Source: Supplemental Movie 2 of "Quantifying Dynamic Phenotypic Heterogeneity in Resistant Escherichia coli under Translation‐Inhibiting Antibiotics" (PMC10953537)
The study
The authors use time-lapse microscopy to follow single cells of a resistant E. coli K-12 strain under different concentrations of chloramphenicol (Cm), an antibiotic that blocks translation at the ribosome. They measure growth (cell cycle time), gene expression and cell area in each cell over time.

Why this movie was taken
It is the fluorescence view of a micro-colony in 0.9 mM Cm, just below the minimum inhibitory concentration (1.0 mM); Movie 1 is listed as bright field under the same condition. The strain carries YFP fused to the gene cspC, and a Cm-resistance gene (CAT) downstream. Yellow is YFP, reporting cspC expression. Cells are held under an agarose pad in a flow chamber at 37 °C, with M9 medium containing Cm supplied continuously; 100x oil objective. Single panel, no printed clock or scale bar. Images in the study were taken every 12 min for 30 to 35 h; this file has only 30 frames, so the time between its frames is not known.

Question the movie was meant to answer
How do growth and YFP fluorescence of individual cells in a micro-colony behave over time in 0.9 mM Cm?

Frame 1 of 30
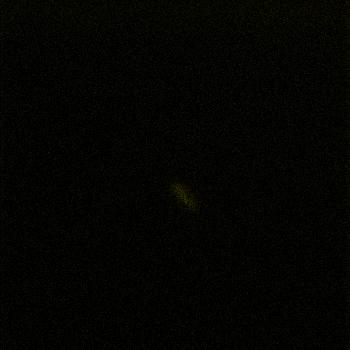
A single E. coli founder cell sits under the agarose at the start of a race between an antibiotic and the enzyme that destroys it. Chloramphenicol diffuses in, binds the 50S ribosomal subunit and stalls peptide elongation. CAT inactivates it by transferring an acetyl group from acetyl-CoA, but CAT must itself be made by those ribosomes. In other resistant strains this loop can split genetically identical cells into growing and arrested ones, because a cell with too little CAT cannot easily make more. At 0.9 mM, just under the MIC, and with fresh drug always flowing in, small differences in CAT content could matter a great deal.

CspC is an RNA-binding protein of the cold-shock family that E. coli makes even at 37 °C. Its YFP fusion reports how much product the cell has accumulated, set by synthesis against dilution by growth. With CAT downstream, YFP probably also tracks CAT loosely, though it does not measure drug breakdown.

The founder is one short rod with YFP barely above background, spread along its length, so it holds a low but detectable store of the fusion. One frame cannot show whether it is growing or stalled, and non-fluorescent neighbours would be invisible here.

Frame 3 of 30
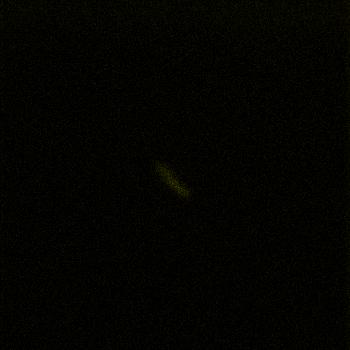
The founder is growing, which settles the question left open at the start: enough of its ribosomes still escape chloramphenicol to support new biomass. The rod lengthens by nearly half over two frames while its width changes little, as expected when E. coli inserts new peptidoglycan along its side wall, guided in this species by MreB and the elongation machinery. Sustained growth of this kind needs continuing protein synthesis, so CAT is probably acetylating incoming drug fast enough to keep its internal level below the arresting dose.

YFP stays faint but does not obviously dim as the cell enlarges. New CspC-YFP is therefore probably being made about as fast as growth dilutes it, although a signal this weak could hide a modest fall.

The YFP still fills one continuous rod, with no gap at midcell to indicate division, and the bright-field movie of the same cell shows no septum either. The whole cell also shifts position, more likely through drift of the pad or stage than swimming.

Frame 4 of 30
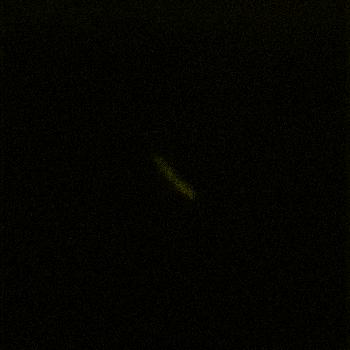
The founder keeps elongating at roughly its earlier pace, so chloramphenicol has still not shut down its translation. The rod gains about another 15 to 20% in length in one frame interval, after nearly half over the previous two, with no clear slowing. Both poles move outward by similar amounts while the middle stays nearly in place. This is lengthening of the cell itself rather than drift, and it fits wall insertion along the cylinder, since E. coli poles are largely inert.

YFP remains about as bright in the longer cell, so total CspC-YFP has probably risen with volume. That supports the idea that synthesis is keeping up with dilution, and CAT production may be keeping up too. The half toward the future broad end of the lineage is about a quarter brighter than the other half, which may be unequal content or a slight tilt out of focus.

The YFP outline looks slightly narrowed near midcell, where FtsZ would assemble the division ring. The bright-field movie shows at most a shallow waist there, so this could be an early constriction but is not yet a division.

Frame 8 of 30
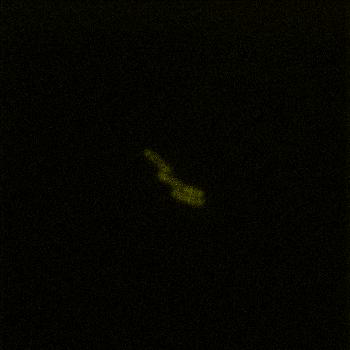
The founder has become a small lineage, so cells under near-inhibitory chloramphenicol are completing division as well as growing. The chain first lengthens by almost half as a nearly straight rod. The bright-field movie of the same colony shows a midcell constriction at frame 5 and three constrictions one frame later, so the founder was dividing while its fluorescence still looked continuous, and the faint midcell narrowing noted earlier was probably the first septum. At frame 7 there are four cells, two of them folded side by side; at frame 8 there are at least five, because one cell of the folded pair has divided again, while the two cells at the other end are long and offset from each other.

Sisters pushing against each other under agarose commonly buckle at their new poles and slide alongside, which would explain the sudden rearrangement.

YFP is about half again as bright as at frame 4 even while the cells are still in single file, despite the added biomass, so CspC-YFP synthesis is outpacing dilution. The half of the lineage that folds first is also about 30 to 50% brighter than the other half; inherited content could cause this, with blur between the side-by-side cells adding to it after they fold.

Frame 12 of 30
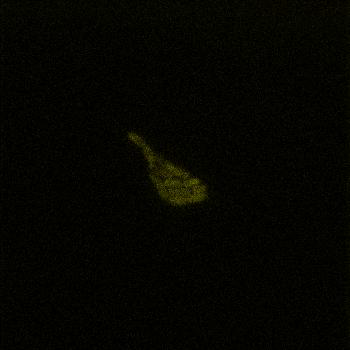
The lineage keeps growing and dividing under 0.9 mM chloramphenicol and is turning from a chain into a packed micro-colony. The fluorescent area grows by roughly 90% over four frames, close to one doubling and not clearly slower than the founder's elongation. Translation, and probably CAT-based detoxification, is therefore being passed on to the descendants.

The cells first thicken the middle of the chain, then fill the bend beside the lower group, giving a wedge several cells wide. Growing cells held under agarose probably slide alongside one another as they push. Faint dark seams separate some neighbours in the wedge; the bright-field movie resolves them as at least eleven cells, lying in rows in a single layer, so cell number has about doubled since frame 8. Two of these cells remain end to end in single file at the free end, and their outer tip is pushed farther away in the last two frames.

CspC-YFP stays about as bright as biomass nearly doubles, so synthesis roughly matches dilution. The thin end looks slightly dimmer, but it collects less blur from neighbours, so this is not evidence of an arrested or low-expressing cell.

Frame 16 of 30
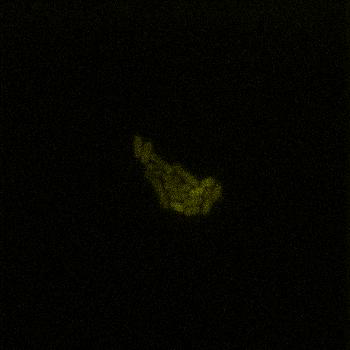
The colony keeps growing in 0.9 mM chloramphenicol, but more slowly per frame: its fluorescent area rises by about 40% in four frames, against a near doubling over the previous four. Partial translation inhibition could cause this. The bright-field movie shows the cells still in one layer, so hidden overlap is unlikely to account for the shortfall, though tighter packing may take a small part.

Growth stress is again being released by buckling. At the free end, the single file breaks at a notch, and its two cells swing together until they lie nearly side by side, repeating the earlier folding of the founder's lineage. At the broad end, several cells turn across their neighbours' axes and bulge outward as a lobe, probably because pushing neighbours and agarose friction restrict straight extension.

CspC-YFP is becoming less even, with some cells in and beside the lobe brighter than the middle and free end. Inherited differences in expression or slower dilution in particular cells could produce this, and CAT might differ with it. No dim cell can yet be called arrested.

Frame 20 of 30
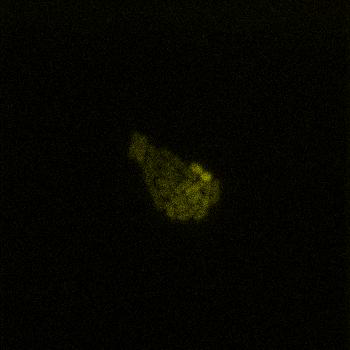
The colony is still growing in 0.9 mM chloramphenicol. Its fluorescent footprint expands by roughly a third, a little below the previous four frames. Much of the new area comes from the middle swelling sideways as long rods there extend. Those cells carry less CspC-YFP than the broad end, so low reporter in this region has not stopped expansion. At the free end the two folded cells merge into one short, dim block in fluorescence, but in the bright-field movie they remain two parallel rods; the outer one lengthens by more than a quarter without dividing, direct evidence that a low-reporter cell is growing.

The lobe's outer edge brightens first, then two compact, much brighter spots emerge there. In bright field one rod on that edge divides between frames 18 and 19 into two short cells at these positions, so the spots are two neighbouring cells, probably sisters, rather than protein clusters in one cell or a stack. Their shared high CspC-YFP fits inheritance plus further synthesis, while a slight tilt, suggested by their sharper bright-field contrast, may exaggerate it. The brighter streak deeper in the lobe persists, favouring a stable difference between cells over noise.

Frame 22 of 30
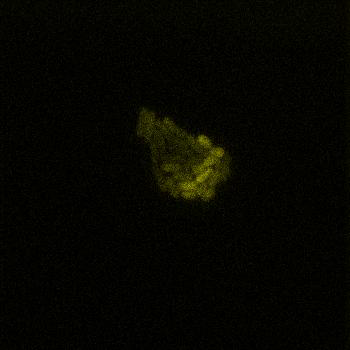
The colony is separating into groups with clearly different CspC-YFP levels while still expanding, by roughly 17% over two frames. The bright streak becomes a band of rods across the lobe, continuing toward bright cells at the broad edge, while the middle and free end stay dim. Bright cells lying together could be relatives that inherited similar expression. More synthesis or slower dilution would both raise YFP, so brightness alone does not identify the better-protected cells. The rise is quick, and sharper focus may add to it, but the bright-field movie shows these rods side by side in one layer, so stacking is not the cause.

The two bright cells on the lobe's edge look farther apart, with a dimmer gap between them, mostly because their brightest points shift within the lengthening rods. One of them now seems to continue into the band because another bright rod lies against it.

In the dim middle, the end of a long rod pushes out beside the free-end block, and the outer cell of that block lengthens by a further tenth or more. Low reporter there still coincides with growth.

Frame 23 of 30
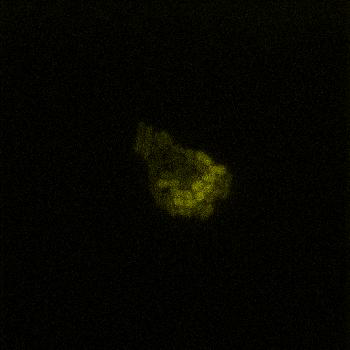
The CspC-YFP contrast between the lobe and the rest sharpens, while the colony's footprint grows by only a few percent. The compact outer spot now reads as a short rod lying along the colony edge. In the bright-field movie that cell already lay flat there with almost the same length, so a change in focus explains the spread better than a raised cell settling or rapid growth.

The bright band across the lobe resolves into several neighbouring short segments, which match separate short rods in bright field, and a seam sets it apart from the bright group beside it. That group's brightest cells now sit about one cell row inside the broad edge, with a dimmer row outside them.

The free end drops by about a third in one frame while the band's brightest cells hardly change. Dilution cannot act that fast at this growth rate, so focus is the likely cause. The cell end beside the free-end block stands out more clearly, and the outer rod of that block is slightly longer again, with no sign that these dim cells have arrested.

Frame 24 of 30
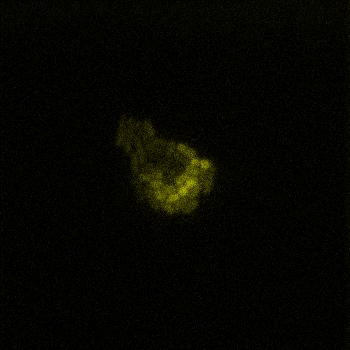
The colony is still enlarging, its footprint up by roughly a tenth, although some of that is dim margin regained through better focus. Its low-CspC-YFP cells still look active. The cell end beside the free-end block pushes outward by a fraction of a cell width until it is nearly level with its neighbour, and together they make a two-pronged dim end. The bright-field movie shows these as long parallel rods, so elongation is the likely cause, although sliding under pressure from other cells could do the same. Low reporter therefore still does not mark arrest.

In the lobe, the outer end of the bright band condenses into a compact spot again, and the band's inner segments line up as one brighter streak running into the broad group. In bright field the streak is a row of separate short rods, so it is not one long cell. Its brightest cells rise by nearly a third in one frame, more than one interval of synthesis would readily supply, so clearer focus probably contributes. The persistence of bright cells around a dim middle is the firmer result, consistent with lasting differences in CspC-YFP content; whether CAT content differs in the same way remains a guess.

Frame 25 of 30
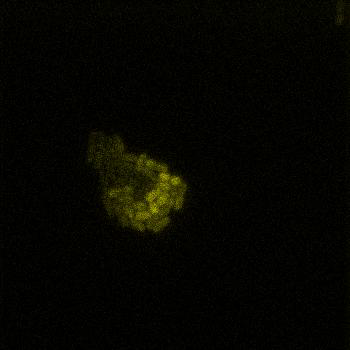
The colony's cells keep their CspC-YFP differences through a jump of the whole field, while the footprint grows by about 5%. All the cells move together by more than a quarter of the colony's width, so this is stage or pad displacement. It brings a faint rod into view at the field's edge, probably a separate E. coli cell that also holds some reporter.

The bright streak now breaks into several short bright bodies with darker seams, and cell ends stand out along the colony's edge. The bright-field movie already showed separate short rods here, so this is sharper fluorescence focus rather than a burst of division. Reporter-rich cells also show farther along the edge toward the free end, through clearer focus or sliding rather than rapid synthesis.

The middle stays dim and the two-pronged end keeps the same brightness, so there is no sign of dilution outpacing synthesis in this interval. Its outer rod is almost unchanged in length, so growth there is at most slow.

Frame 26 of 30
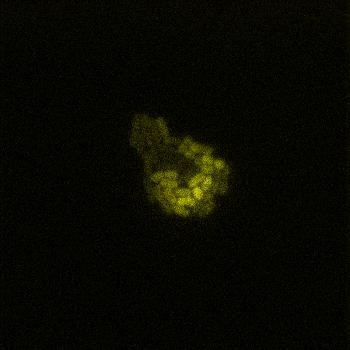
The colony's split into reporter-rich and reporter-poor cells becomes clearer, while growth in 0.9 mM chloramphenicol continues, the footprint rising by about 9%. High-CspC-YFP cells now form a horseshoe around a dim middle, because short rods on the side opposite the lobe brighten and show a sharp border against it. Two of them already stood out weakly there. The brightest compact cell rises by about a third, but the dim free end rises by as much, so better focus or stronger excitation across the field probably reveals an existing difference; synthesis alone is unlikely to raise so many cells at once. The outermost rim stays dimmer, so reporter level does not simply follow access to the colony's edge.

After allowing for another displacement of the whole field, the dim two-pronged end sits slightly farther from the broad end, and its outer rod is a little longer, which fits slow growth. The bright-field movie shows cells throughout the dim middle, so the pocket inside the horseshoe holds very low-YFP cells rather than a real gap.

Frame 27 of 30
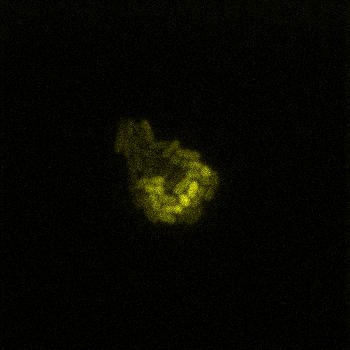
The colony keeps its uneven CspC-YFP distribution while growing slowly, its footprint up by perhaps 5% once another displacement of the field is allowed for. The brightest compact cell persists, and its neighbour toward the lobe now forms a similarly bright short rod in line with it. These may be related cells that inherited high reporter levels, but tilt or focus probably adds to a rise this fast.

Along the edge toward the free end, the reporter-rich cells I noted lately look dimmer and more elongated. Nearby cells brighten at the same time, so local settling or focus explains this better than dilution across the colony.

Faint signal now fills more of the dim middle, as expected of low-YFP cells; the bright-field movie shows rods across this whole region. A deeper notch separates the two prongs at the free end, probably two cell groups parting slightly or coming into clearer focus; it does not demonstrate division.

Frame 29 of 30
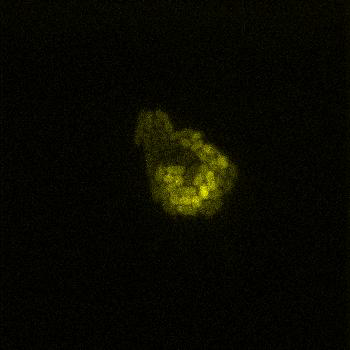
The colony holds its CspC-YFP differences while growth fades: once the whole-field displacement is allowed for, its footprint gains about 5% by frame 28 and nothing measurable after that. Growth may be very slow, or new cell material may be hidden if cells in the crowded middle have begun to overlap, but nothing here shows that all the cells have arrested.

Short reporter-rich cells stand out again along the edge toward the free end, first as separate bodies and then as a nearly continuous arc around the dim middle. Their return supports the view that they did not lose reporter when they dimmed at frame 27. The brightest compact cell rises slightly and then holds level, so its CspC-YFP is no longer clearly accumulating. Its lobe-side neighbour fades somewhat, so that cell's recent brightness was probably partly tilt or focus.

The middle keeps a faint signal but darkens beside the arc. The bright-field movie shows crowded rods there, so these are low-YFP cells rather than an empty gap. The notch between the free-end prongs is shallower again, so the deepening I noted was not lasting separation.

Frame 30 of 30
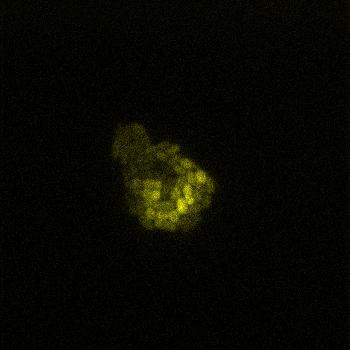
The colony ends the movie still divided into reporter-rich and reporter-poor cells, with no measurable growth in this last interval: its footprint stays within a few percent once the field's displacement is removed. The brightest compact cell persists at the same level, and its lobe-side neighbour is again a bright short rod. That neighbour therefore probably does hold much CspC-YFP, and I gave tilt or focus too much credit for its brightness when it faded at frame 29.

The arc breaks back into separate bodies and dims toward the free end, while the notch there almost disappears. Both features have fluctuated, so neither shows loss of reporter or movement of cells.

Over the whole movie, one founder sustained growth and division in 0.9 mM chloramphenicol, then colony expansion slowed as CspC-YFP became uneven. Partial translation inhibition probably contributes, with unequal synthesis and dilution among lineages. The bright-field movie shows the outermost low-reporter rod at the free end about 75% longer than at frame 16 and still undivided, so at least one dim cell grew while division lagged. Whether dim cells as a class grow differently, or bright cells carry more CAT, still needs every cell to be tracked.

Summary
Chloramphenicol stalls ribosomes, while CAT acetylates the drug but must itself be made by those ribosomes. Growth therefore depends on translation and detoxification sustaining each other. In 0.9 mM drug, one faint founder elongates by nearly half over frames 1–3 and by another 15 to 20% at frame 4. The matching bright-field movie shows it constricting at frame 5, four cells at frame 7, at least five at frame 8 and at least eleven at frame 12, while the chain buckles and folds. Fluorescent area nearly doubles over frames 8–12, then grows by about 40% to frame 16 and a third to frame 20. It still gains about 6% per frame from frame 22 to 28, then nothing measurable to frame 30. Bright field shows mostly a single layer, so overlap hides little of this except perhaps in the crowded late middle.

CspC-YFP, set by synthesis against dilution, rises by about half between frames 4 and 6, then stays fairly steady through frame 12. It becomes patchy by frame 16 and forms a bright band by frame 22, then a horseshoe of bright cells around a dim middle at frame 26, which persists to frame 30. The brightest cell gains about 75% from frame 22 to 28 and then levels off, while the free end only fluctuates. Elapsed hours are unknown because the frame interval is not given.

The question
The movie answers this partly. The founder and its descendants grow and divide just below the MIC, and the colony's expansion slows and stops being measurable by frames 28–30. Fluorescence rises from barely detectable to strong in some cells, while the middle and free end stay dim (frames 22, 26 and 30). Low reporter does not mark arrest: in bright field the outermost free-end rod, one of the dim cells, lengthens by about 75% from frame 16 to 30, mostly before frame 24, yet does not divide. High reporter does not guarantee growth either: in the companion movies of dormant cells at the same dose, a founder divides once and the two cells then stay nearly the same size while remaining fluorescent.

Full cell cycle times, cell areas and expression histories cannot be read from fluorescence, because focus varies and neighbours blur together. The link between a cell's YFP and its growth rate therefore remains open, as does its CAT activity.

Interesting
1. Brightening accompanies slower expansion (frames 16–28). Slower dilution alone probably does not explain it: from frame 22 to 28 total YFP nearly doubles while area grows by about 40%, and YFP gained per unit area per frame is nearly twice that of frames 12–16, assuming constant exposure and frame spacing. In the 0.8 mM colony (Movie 5), a subset also brightens late, starting while area growth is still steady. Expression rising under drug stress fits both, but its cause is unknown. A constitutive reporter would test whether the rise is specific to cspC.

2. Bright cells adjoin one another around a dim middle, while part of the outer rim is also dim (frames 26–30). Inherited expression or a shared local environment could produce this. One bright pair arises when a rod at the lobe's edge divides between frames 18 and 19, which favours inheritance in that case. Lineage trees could compare relatives with unrelated neighbours, and single cells in a mother machine would remove crowding.

3. Many late bright bodies look about half the founder's length (frames 26 and 30). Bright field resolves them as separate short rods, so they are mostly small, divided cells rather than long rods tilted upright, while the free-end rod elongates without dividing. Whether reporter level predicts division timing is a guess here, because the dim middle is too crowded to measure. Membrane staining would give true lengths for every cell.

